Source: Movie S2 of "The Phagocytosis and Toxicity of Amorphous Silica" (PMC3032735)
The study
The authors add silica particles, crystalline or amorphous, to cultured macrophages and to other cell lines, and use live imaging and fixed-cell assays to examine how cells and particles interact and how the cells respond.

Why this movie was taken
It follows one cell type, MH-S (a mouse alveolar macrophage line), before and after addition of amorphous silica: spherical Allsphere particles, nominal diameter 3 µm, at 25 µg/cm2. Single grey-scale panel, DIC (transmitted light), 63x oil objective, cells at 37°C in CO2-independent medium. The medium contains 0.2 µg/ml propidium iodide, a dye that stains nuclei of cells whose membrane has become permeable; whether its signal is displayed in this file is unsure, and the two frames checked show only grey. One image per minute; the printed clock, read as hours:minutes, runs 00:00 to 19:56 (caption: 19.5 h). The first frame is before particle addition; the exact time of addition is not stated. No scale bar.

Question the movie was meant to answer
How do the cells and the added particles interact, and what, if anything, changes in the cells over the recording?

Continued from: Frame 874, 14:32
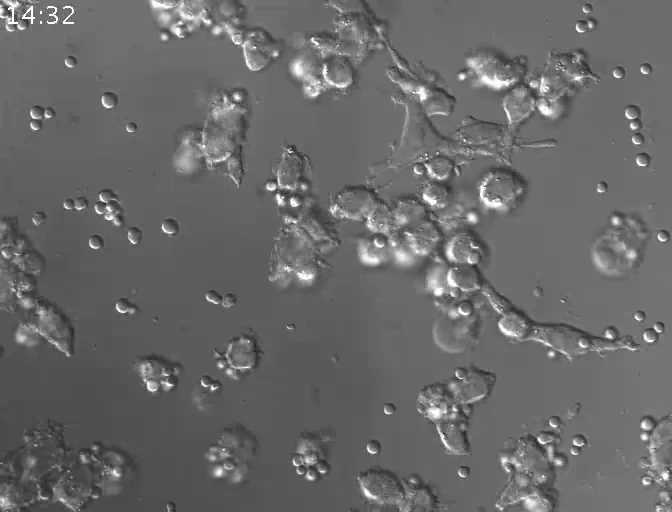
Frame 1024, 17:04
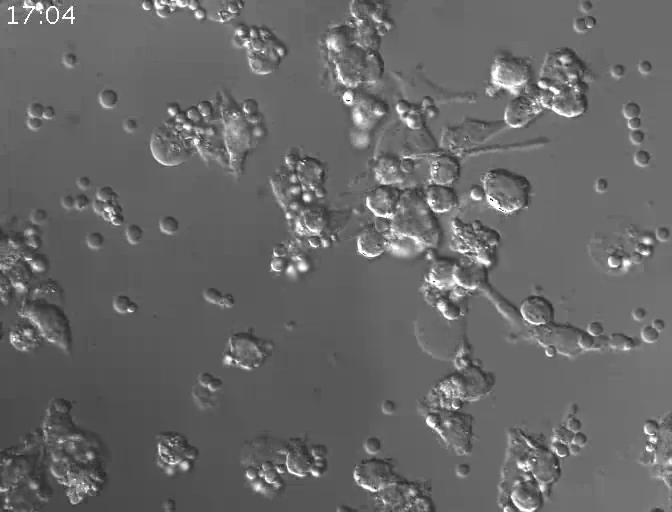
More macrophages are now failing, and lysis has become the better explanation for the ballooning. The right-hand cell that swelled thins to a faint, flat ghost by 17:04 while its sphere cargo stays sharply in focus at the same site, which argues against simple lifting. The disc below the core persists as an almost featureless membrane sac. The isolated bottom cell, swelling since about 13:06, is a broad pale disc by 15:24, its spheres bunched at one pole. Cytoplasm has probably been lost through ruptured membrane, but no propidium iodide signal confirms it. A smooth ball also stands out from the upper-left group from about 15:24.

Another cell, at the core's right edge, changes from smooth to knobbly between 15:48 and 16:12. That resembles apoptotic blebbing, so more than one death route is possible.

The flat cell above the core becomes thin and faint, its upper neighbour leaves membrane remnants and spheres, and core cells round up. Some survivors still move: one reaches the pale bottom cell and its spheres by 16:50, perhaps to scavenge the released silica.

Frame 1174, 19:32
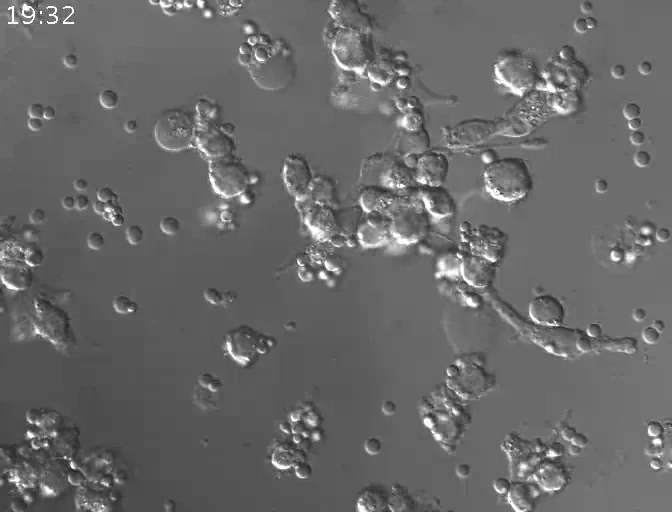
The macrophages continue to fail one by one, and a fresh example shows the order of events. A compact, sphere-laden cell left of the upper chain carries a small smooth bulge from the start of this interval; between 18:44 and 19:32 it grows from about two to nearly three sphere diameters across, becoming a large pale disc with the spheres bunched at one pole. The membrane has probably lost cortical support and let water in, as in early lytic death. The sac below the core narrows as it stretches between the core and the cell below, then blurs after 18:44, probably through focus, since its outline can still be followed. The right-hand ghost still holds its spheres in place. Propidium iodide gives no visible confirmation.

Survivors are also losing spread shape: the upper-left spiky cell rounds up by 18:18 and shifts toward the core, and the thin sheet above the core retracts to a narrow band. Yet the lower-right spindle keeps its form.

At the bottom, the neighbour climbs onto the pale cell by 17:50. Its sac and spheres show beside the neighbour again from 18:36, then the sac loses its outline between 18:48 and 19:02, leaving the spheres heaped on the survivor. Collapse after scavenging contact fits, though uptake is not shown. Silica thus seems to outlast its host and may be passed on.

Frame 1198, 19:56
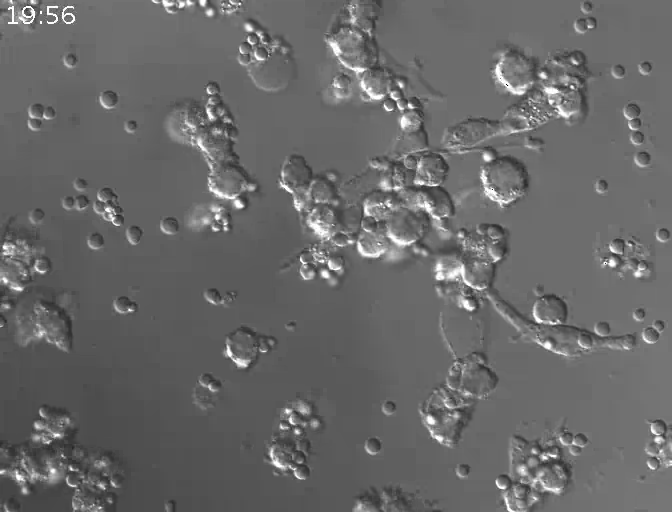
The macrophages end the recording with probably dead and living cells side by side, still mechanically linked. At the upper end of the left-hand group, a pale swollen cell loses its crisp outline from about 19:44. Its granular contents come to lie against the sphere-bearing neighbour, leaving a faint halo. Collapse after lysis is likely and the neighbour may be scavenging it, though a focal shift could contribute.

The edges of the sac below the core sharpen again by 19:50, with little change in width, so it persists as an empty-looking membrane sleeve between the core and the cell below, probably under tension. The core's upper-left sheet collapses by about 19:44 into frayed strands, consistent with retraction. Around a cell in the lower-left mass a broad, ill-defined veil appears where a granular round neighbour lay; it could be new protrusion or that neighbour's remains.

Overall, the cells capture and carry silica for hours before many round up, swell or lyse. That timing fits delayed injury from ingested particles, but without visible propidium iodide or an untreated control, neither death nor silica as its cause is proven.

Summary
MH-S macrophages crawl, extend actin-driven protrusions and bind silica spheres, in other work mainly through the scavenger receptor MARCO (PMC4099041). Spheres settle by 00:04. From 00:08 the cells pull in nearby ones, while most beyond reach stay put. Two spheres cross a bare gap at 00:40–00:44, cells pull spheres off a clump at 00:50, and another clump gives way at 01:56–01:58. At 02:44 a thin process is seen joining a cell to a free sphere, which is drawn in by 02:52. Many spheres remain on cell surfaces for hours; others lie within cell outlines, one entering between 04:36 and 04:44. Between 03:40 and 03:42 flow, probably from a second addition, removes weakly attached cells and roughly doubles the isolated spheres. The remaining cells gather heavy loads by 06:12, yet about half of the isolated spheres never move. The network disperses and reforms until about 10:00. Isolated pale swellings appear earlier (02:24, 08:04), but from about 10:24, and increasingly from 13:06, sphere-bearing cells swell into smooth pale discs; by 17:04 one is a faint ghost holding its spheres. Others round up or turn knobbly. At 19:56 probable corpses lie beside intact-looking cells, including a well-spread spindle.

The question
The movie answers partly. Binding and gathering are clear: compare 00:00 with 00:52, and the heavily loaded cells at 06:12. Engulfment is likely, best seen at 04:36–04:44, and mouse bone-marrow macrophages take up amorphous silica of all sizes tested (PMC3969333); but DIC cannot separate enclosed spheres from those above or below a cell. Cells change from spreading and migrating (to about 10:06) to frequent rounding, ballooning and loss of cytoplasmic detail (12:36–19:56). The right-hand cell is the best case: spread at 10:06, a remnant around spheres at 19:56. This fits delayed, asynchronous death after silica loading. Propidium iodide gives no visible confirmation in this grey-scale file. COS7 cells in the companion recording gather spheres around their nuclei and mostly stay spread at 13:20, with some rounding by 16:28 and no propidium iodide-stained nuclei according to its caption. That argues against imaging alone as the cause, but it is another cell line; without untreated MH-S cells, long culture or the 03:42 disturbance could contribute.

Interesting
1. Macrophages pull spheres from a distance and break clumps (00:44, 00:50, 01:58). At 02:44–02:52 a thin process, probably a filopodium, is resolved: it joins one sphere of a pair, swings, and the sphere travels about 5 µm while its partner stays still. I am confident of active pulling, fairly confident of the structure there, less so elsewhere. Test: membrane and F-actin imaging, with actin or myosin II inhibitors and MARCO blockade.

2. Swelling cells bunch spheres at one pole of a smooth, clear disc (10:24, 15:24, 18:44–19:32). The cortex may detach as water enters, leaving cargo held by residual cytoskeleton. Confidence in swelling is good; in lysis, moderate. Test: displayed propidium iodide with lysosomal and actin reporters; compare osmotic protection and inhibitors of necrosis, pyroptosis and caspases.

3. Silica outlasts its host: spheres stay with the right-hand ghost, and a neighbour reaches a pale loaded cell by 16:50; when that cell's sac collapses between 18:48 and 19:02, the spheres remain heaped on the neighbour. Survivors may inherit particles and damage. Persistence is fairly sure, transfer tentative. Test: mix differently labelled cells with fluorescent silica, score transfer in three dimensions, and relate each cell's load to survival.

